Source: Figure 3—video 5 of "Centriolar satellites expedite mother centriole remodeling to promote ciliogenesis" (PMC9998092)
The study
The authors made mice lacking PCM1, a protein needed to form centriolar satellites (small membrane-less granules around the centrosome and the base of cilia), and examined cilia in several tissues and cultured cell types. Among these are the multiciliated cells lining the trachea, which carry many motile cilia each.

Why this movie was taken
It is part of the examination of motile cilia in the airway. It shows a wholemount preparation of trachea from a 2-month-old Pcm1−/− mouse; a separate movie shows a 3-month-old wild-type mouse for comparison. It is a single greyscale panel from high-speed video microscopy (60× water-immersion objective, 250 frames per second, so 4 ms per frame). No fluorescent marker is mentioned for this movie, and the image appears to be transmitted light. The clock printed at top left runs from 0 to 996 ms in the usable frames. Scale bar 5 µm. No structures are labelled in the frames.

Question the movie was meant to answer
What is the motion of the tracheal cilia like in a mouse without PCM1?

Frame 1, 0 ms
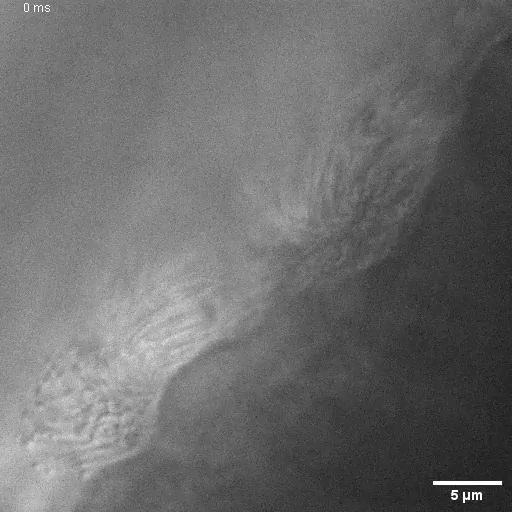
Multiciliated cells of the tracheal epithelium line the edge of this tissue, and their motile cilia project from the apical surfaces into the fluid of the lumen. Each cilium grows from a basal body docked at the apical membrane. In normal airway, axonemal dyneins slide the microtubule doublets to bend the cilium through an effective and a recovery stroke, and coordinated strokes move mucus along the airway. Mouse tracheal cilia typically beat at roughly 10 to 20 Hz, so 4 ms sampling should resolve each cycle.

These cells lack PCM1 and therefore should lack centriolar satellites, which help deliver proteins to centrioles and basal bodies. PCM1 also marks the fibrous granules present while multiciliated cells amplify their centrioles. The movie tests whether cilia built without it can beat, and how well.

The mutant cells have plainly made cilia: dense tufts of fine, roughly parallel shafts rise from the epithelial border in at least two stretches. Some shafts lie side-on and gently curved, whereas the lowest tuft looks speckled, probably because its cilia are viewed obliquely or cross one another. A smooth bulge without visible cilia beside the lower tufts may be a neighbouring non-ciliated cell. One frame cannot tell beating cilia from still ones.

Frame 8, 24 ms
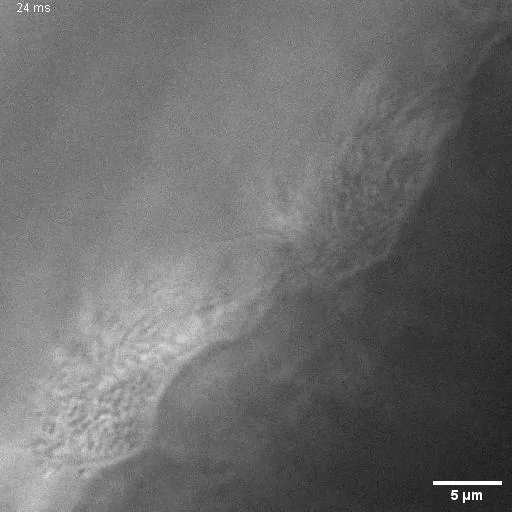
The cilia are beating, so axonemal dynein motors work in these airway cells without PCM1. Within 24 ms the tufts rearrange while the epithelial border and the smooth bulge beside them stay put, so the movement belongs to the cilia and not to tissue drift.

In the middle tuft, long parallel shafts progressively give way to shorter, broken segments. The lowest tuft loses the shafts lying along its base and becomes an almost even field of speckles, and the upper tuft also trades many of its long shafts for a finer texture. Cilia probably turn from side-on to nearly end-on as they bend through the focal plane, which supports the earlier reading of the speckles as obliquely viewed cilia.

The change builds over successive frames and involves many neighbouring cilia, suggesting a shared sweep within each tuft. No tuft has clearly returned to its starting posture, so beat frequency and the effective stroke's direction remain unknown.

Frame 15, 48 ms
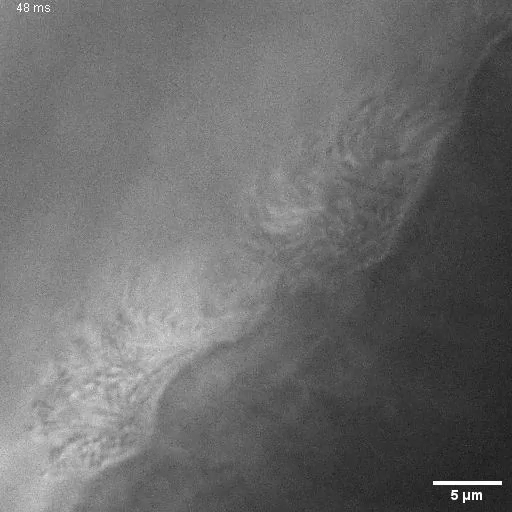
The cilia of the lowest tuft swing out of their nearly end-on posture and back toward side-on, so the axonemes are bending in more than one direction rather than drifting one way. Speckles persist until about 32 ms. By 40 to 44 ms short oblique shafts fill the tuft, clearest near its base, and by 48 ms those basal shafts are breaking into short segments again while streaks remain farther out. Cilia within one tuft are therefore probably at slightly different phases.

The upper tuft also regains curved shafts. On its flank facing the lower tufts, a plume that stood fairly upright bends over into hooks by 44 to 48 ms, showing that these axonemes can bend strongly.

The shafts at the lowest tuft's base near 44 ms recall those at 0 ms, but the rest of the tuft has turned side-on instead of beaded, so these are probably different parts of the beat. No tuft has yet repeated a whole posture. A cycle therefore probably lasts longer than 48 ms, slower than about 20 Hz.

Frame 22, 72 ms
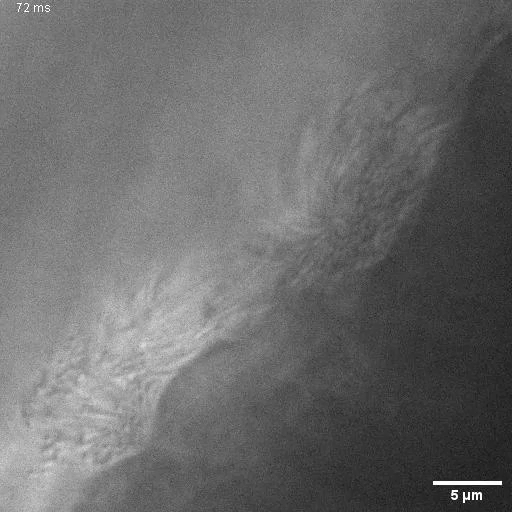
The cilia go from strongly bent to extended, so axonemes lacking PCM1 input can reverse a deep bend within about 20 ms. On the upper tuft's flank facing the lower tufts, the hooked plume curls further at 52 ms, fades and lies low by 60 to 64 ms, then rises as long, gently curved shafts by 68 to 72 ms. This could be a curled recovery stroke giving way to a straighter effective stroke, but the directions are not yet established.

The middle tuft regains long parallel shafts beside the bulge from about 64 ms, so it and the upper tuft extend at nearly the same time. The lowest tuft stays mixed, with side-on shafts above a speckled base.

The middle tuft had similar shafts at 0 ms and is only now coming back to that posture. Its cycle is therefore probably at least about 70 ms, no faster than roughly 14 Hz.

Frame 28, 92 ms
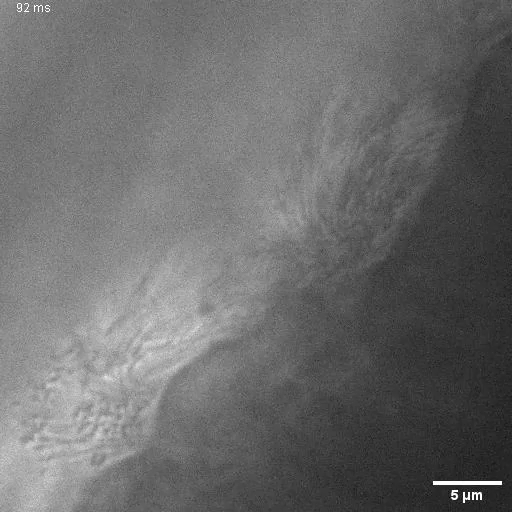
The tufts pass from a fast sweep into a slower part of the beat, and they are not in step. In the lowest tuft, the short side-on shafts seen at 76 ms break up by 80 ms. By 84 to 92 ms a cluster of beads, probably cilia viewed nearly end-on, sits beside the bulge while long shafts lie along the tuft's base. That arrangement then changes little, so these axonemes probably slow near a turning point.

The middle tuft keeps its parallel shafts, which become longer and clearer, and the upper tuft's flank holds a fan of fairly upright shafts. Extended postures therefore last 20 ms or more, unlike the quick curl and rise before them.

The middle tuft was back in its 0 ms posture by about 76 ms, which suggests about 13 Hz. The lowest tuft's beads and basal shafts come to resemble those at 0 ms only now, so its cycle is probably 90 ms or more, 11 Hz or slower. The two may run at different tempos, but one cycle is too few to settle this.

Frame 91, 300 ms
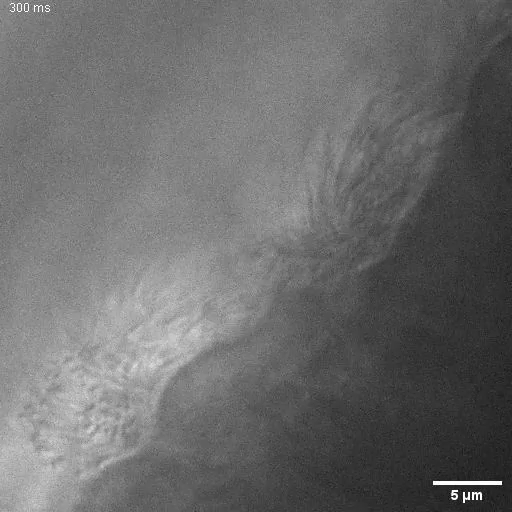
The cilia keep beating with a sustained, repeatable rhythm, so dynein-driven bending without PCM1 is not a brief twitch. On the upper tuft's flank, hooks form near 124, 196 and 268 ms. In the last full cycle the cilia lie low at 208 ms, rise by about 220 to 232 ms, stay extended to roughly 244 ms, curl into hooks by 268 ms, sink again by 276 to 288 ms and stand extended at 300 ms. The hooks are about 72 ms apart, and those near 48 ms fall on the same spacing. The flank therefore beats at about 13 to 14 Hz, within the range reported for mouse trachea (PMC2654158, PMC12566158).

The middle tuft shows its clearest long shafts near 168 and 240 ms, while the upper tuft is extended and nearly 30 ms before its hooks, supporting their similar timing. The lowest tuft cycles more slowly: beads near 104 and 204 ms alternate with side-on shafts near 156 and 256 ms, and beads are gathering again by 288 ms. That is about 100 ms per beat, or 10 Hz. The epithelial border stays put. Fluid transport remains untested.

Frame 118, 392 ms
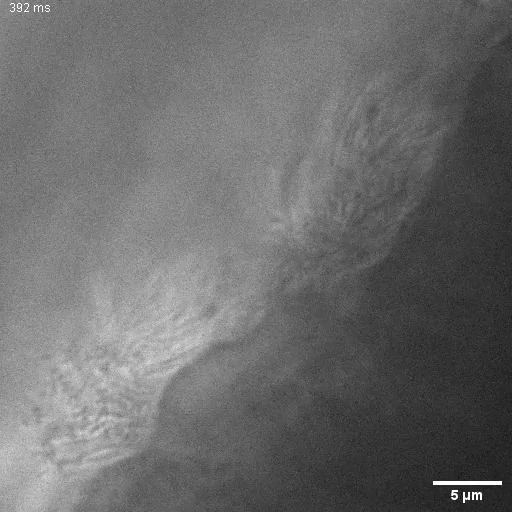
The cilia complete about one more beat with much the same rhythm and range of bending, so dynein activity and axoneme flexibility without PCM1 show no sign of flagging by 392 ms. The upper tuft's flank stands extended until about 312 ms, curls into hooks by 332 ms, lies low around 348 to 360 ms, then rises by 372 ms and remains extended at 392 ms. The low posture returns roughly 72 ms after the previous one, supporting about 13 to 14 Hz.

The middle tuft shows long parallel shafts around 312 to 320 ms, loses them as the upper tuft hooks and sinks, and regains them only from about 384 ms, after the upper tuft is already up. Those two tufts therefore keep similar tempos but the middle one lags slightly. The lowest tuft remains largely beaded to 332 ms and shows side-on shafts at 348 to 372 ms, while the upper tuft is low and then rising; near 252 ms it showed them late in the upper tuft's extended phase. That shifting phase follows from its slower beat, since its side-on shafts return about 108 ms after the previous ones. Its cells may therefore be only loosely coupled to the others.

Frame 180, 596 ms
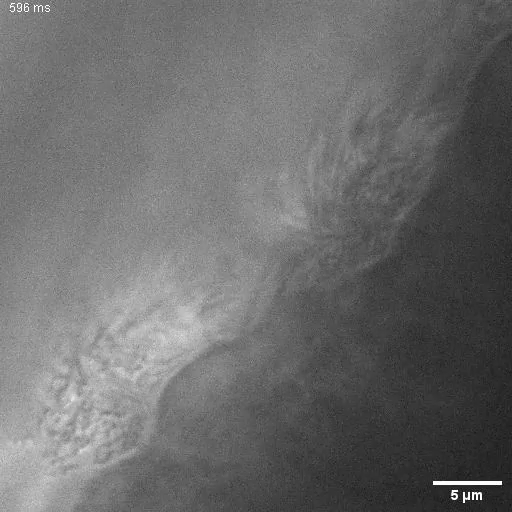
The cilia sustain the same deep, rhythmic beat past half a second, so the axonemes and dyneins keep cycling stably without PCM1. On the upper tuft's flank, cilia lie low near 504 ms, rise by 512 ms, stand extended through 540 ms, hook over at 552 to 560 ms, sink by 572 ms and are up again by 588 ms. Those hooks come about three 75 ms cycles after the hooks at 332 ms, which supports roughly 13 to 14 Hz.

The middle tuft has its clearest shafts at 540 to 552 ms, just before the upper tuft's hooks, and has lost them by 588 ms. Near 240 ms those shafts came almost 30 ms before the hooks; now the gap is about 12 ms, so the middle tuft probably beats slightly more slowly and is falling behind.

The lowest tuft is beaded near 504 ms, side-on around 540 to 552 ms and beaded again by 572 to 596 ms. Its side-on phases near 256, 364, 464 and 548 ms give cycles of about 108, 100 and 84 ms, or roughly 9 to 12 Hz. A slower and less even beat than the upper tuft's would explain its shifting phase, although oblique viewing leaves some doubt.

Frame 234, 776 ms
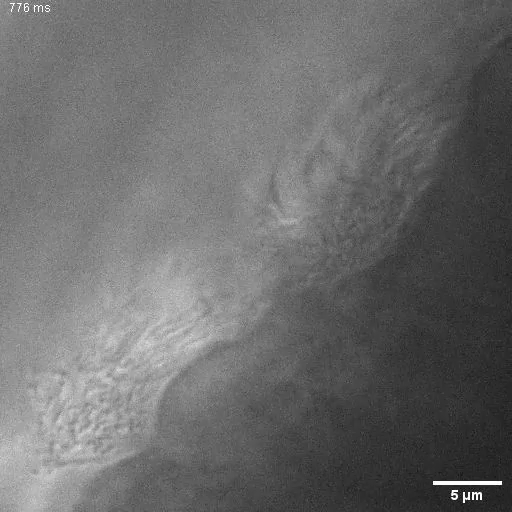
The cilia keep their rhythm past three-quarters of a second, with no visible loss of bend depth, so the axonemes and dyneins made without PCM1 still support sustained beating. On the upper tuft's flank, cilia hook at 624 to 640 ms, are extended at 684 ms, hooked at 708 ms, low at 720 ms, upright again by 740 to 752 ms and starting to hook once more by 776 ms. That cycle of roughly 70 to 75 ms agrees with about 13 to 14 Hz.

The lowest tuft fans into clear side-on shafts at 624 to 632 ms, turns to beads by 684 to 692 ms, fans out again at 720 to 740 ms and is back to beads by 768 ms. Its side-on phases come about 80 and then 108 ms apart, so its beat is slower on average than the upper tuft's but uneven from one cycle to the next.

The middle tuft now shows clear shafts within about 8 ms of the upper tuft's hooks, where earlier they came with its extended posture. Its slow slip in phase continues, so neighbouring cells are probably only loosely coupled. One mutant field cannot assign this to PCM1 loss.

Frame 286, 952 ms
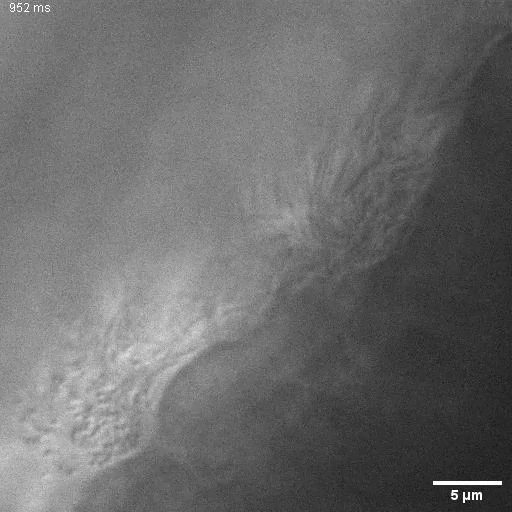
The multiciliated cells are still beating near the end of the one-second recording, with no visible fading of bend depth or rhythm without PCM1. On the upper tuft's flank, cilia hook at 856 ms, fan upright at 880 ms, hook again at 928 ms and re-extend by 952 ms. These matched postures about 72 ms apart support about 14 Hz.

The lowest tuft completes nearly two slower cycles: side-on shafts at 812 to 832 ms, beads at 856 to 880 ms, side-on shafts again at 904 to 928 ms and beads by 952 ms. The two side-on phases are about 100 ms apart, near 10 Hz, and the second comes when a 14 Hz beat would be well out of step. Its cilia probably run at a separate tempo, though oblique viewing leaves some doubt.

The middle tuft shows long shafts at nearly the same time as the upper tuft's hooks: about 8 ms before them near 780 and 852 ms, and a few milliseconds after them near 932 ms. In the first beats its shafts came about 30 ms before the hooks, so its tempo is probably slightly slower, near 13 Hz, and the offset between these two cells is drifting rather than locked.

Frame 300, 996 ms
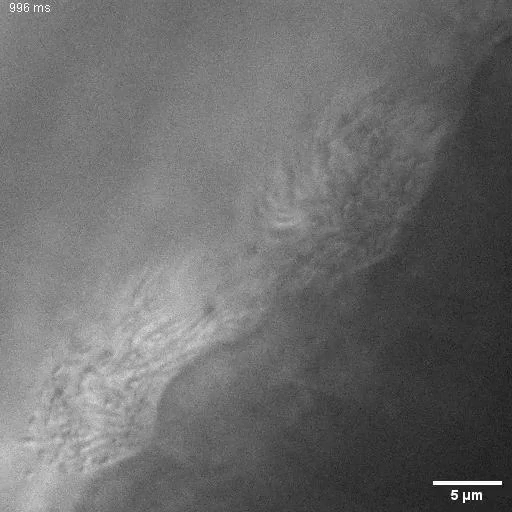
The cilia end the recording still beating at full depth, so these cells can build and power motile axonemes without PCM1. On the upper tuft's flank, cilia remain extended to about 972 ms, start to bend by 980 ms and hook over at 992 to 996 ms. That is close to 70 ms after the hooks at 928 ms and again fits about 14 Hz. The middle tuft forms long parallel shafts alongside those hooks, whereas in the first beats it formed them while the upper tuft was still extended. The two cells have therefore slipped by nearly half a beat over the recording.

The lowest tuft stays beaded through 980 ms, then shows short side-on shafts at its base by 992 to 996 ms. They return about 90 ms after those that began near 904 ms, in keeping with its slower beat of roughly 10 to 11 Hz.

PCM1 is therefore dispensable for sustained, rhythmic motility here, probably because enough axonemal components reach the cilia without satellites. Subtle defects in frequency, waveform or coordination, and effects on mucus transport, cannot be excluded without the wild-type comparison and flow measurements.

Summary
Multiciliated cells bear tufts of motile cilia, each built on a docked basal body and bent by axonemal dyneins as they slide microtubule doublets. Bending makes shafts turn side-on, then nearly end-on as beads, while the epithelial border stays still. These Pcm1−/− cells have dense tufts that beat from the first frames to 996 ms without weakening.

On the upper tuft's flank, cilia extend, curl into hooks, sink low and rise again. Hooks recur in every cycle from 48 to 996 ms, about 73 ms apart, or 13–14 Hz. The middle tuft regains its long shafts every 76 ms, about 13 Hz. The lowest tuft alternates beads and side-on shafts about every 95 ms on average, or 10–11 Hz, but unevenly, with most cycles between 80 and 108 ms.

The middle tuft's long shafts come about 30 ms before the upper tuft's hooks in the early beats and coincide with them by 850–930 ms. Those two cells therefore drift slowly in phase.

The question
Tracheal cilia without PCM1 are motile: they beat rhythmically and bend deeply, at roughly 10–14 Hz depending on the tuft. Mouse tracheal rates in other work run from about 9 Hz at rest (PMC2654158) to about 20 Hz (PMC12566158). The change from hooked at 48 ms to extended at 72 ms shows deep, reversible bending, and hooks at 776 and 996 ms show the rhythm persists. In the paper's wild-type tracheal movie, cilia along the main ciliated stretch share one rate, about 14 Hz. The fastest mutant tufts nearly match that, while the lowest is slower. The movie answers clearly that the cilia beat, but only partly whether they beat normally. One field from each genotype cannot tell a mutant effect from ordinary variation. In cultured mouse tracheal and ependymal cells, acute Pcm1 depletion left most multiciliated cells with abnormal motility, including immotile or rotating cilia (PMC7904937). No tuft here is immotile, but rotation cannot be judged from this view. The upper flank changes fastest as it folds into hooks and slowest when upright; stroke direction and fluid flow were not established.

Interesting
1. Neighbouring tufts keep different tempos, about 13–14, 13 and 10–11 Hz, and the far side of the upper tuft also repeats more slowly, near 11–12 Hz. Individual cells may set their own rate, with weak hydrodynamic coupling. I am confident of the difference, but not that PCM1 loss causes it, even though the wild-type field is far more uniform. Frequency maps of many wild-type and mutant fields, repeated in more viscous fluid, would test this.

2. The kymograph through the lowest tuft has flat plateaus with abrupt edges, as if cilia held postures and switched quickly. Motion does drop briefly at single spots, but the tuft as a whole never stops, and the upper flank slows and speeds up in a similar way. Short slowdowns near stroke reversals are therefore more likely than true pauses. Confidence is moderate, because cilia crossing the focal plane can also look abrupt. Faster imaging and tracing of single side-on cilia would help.

3. The middle and upper tufts slip by about 40 ms, roughly half a beat, over 0.84 s, as their slightly different rates predict. Confidence in the drift is fairly high; what it does to transport is unknown. Recordings of several seconds would show whether they lock again, with tracer beads showing whether timing affects flow.

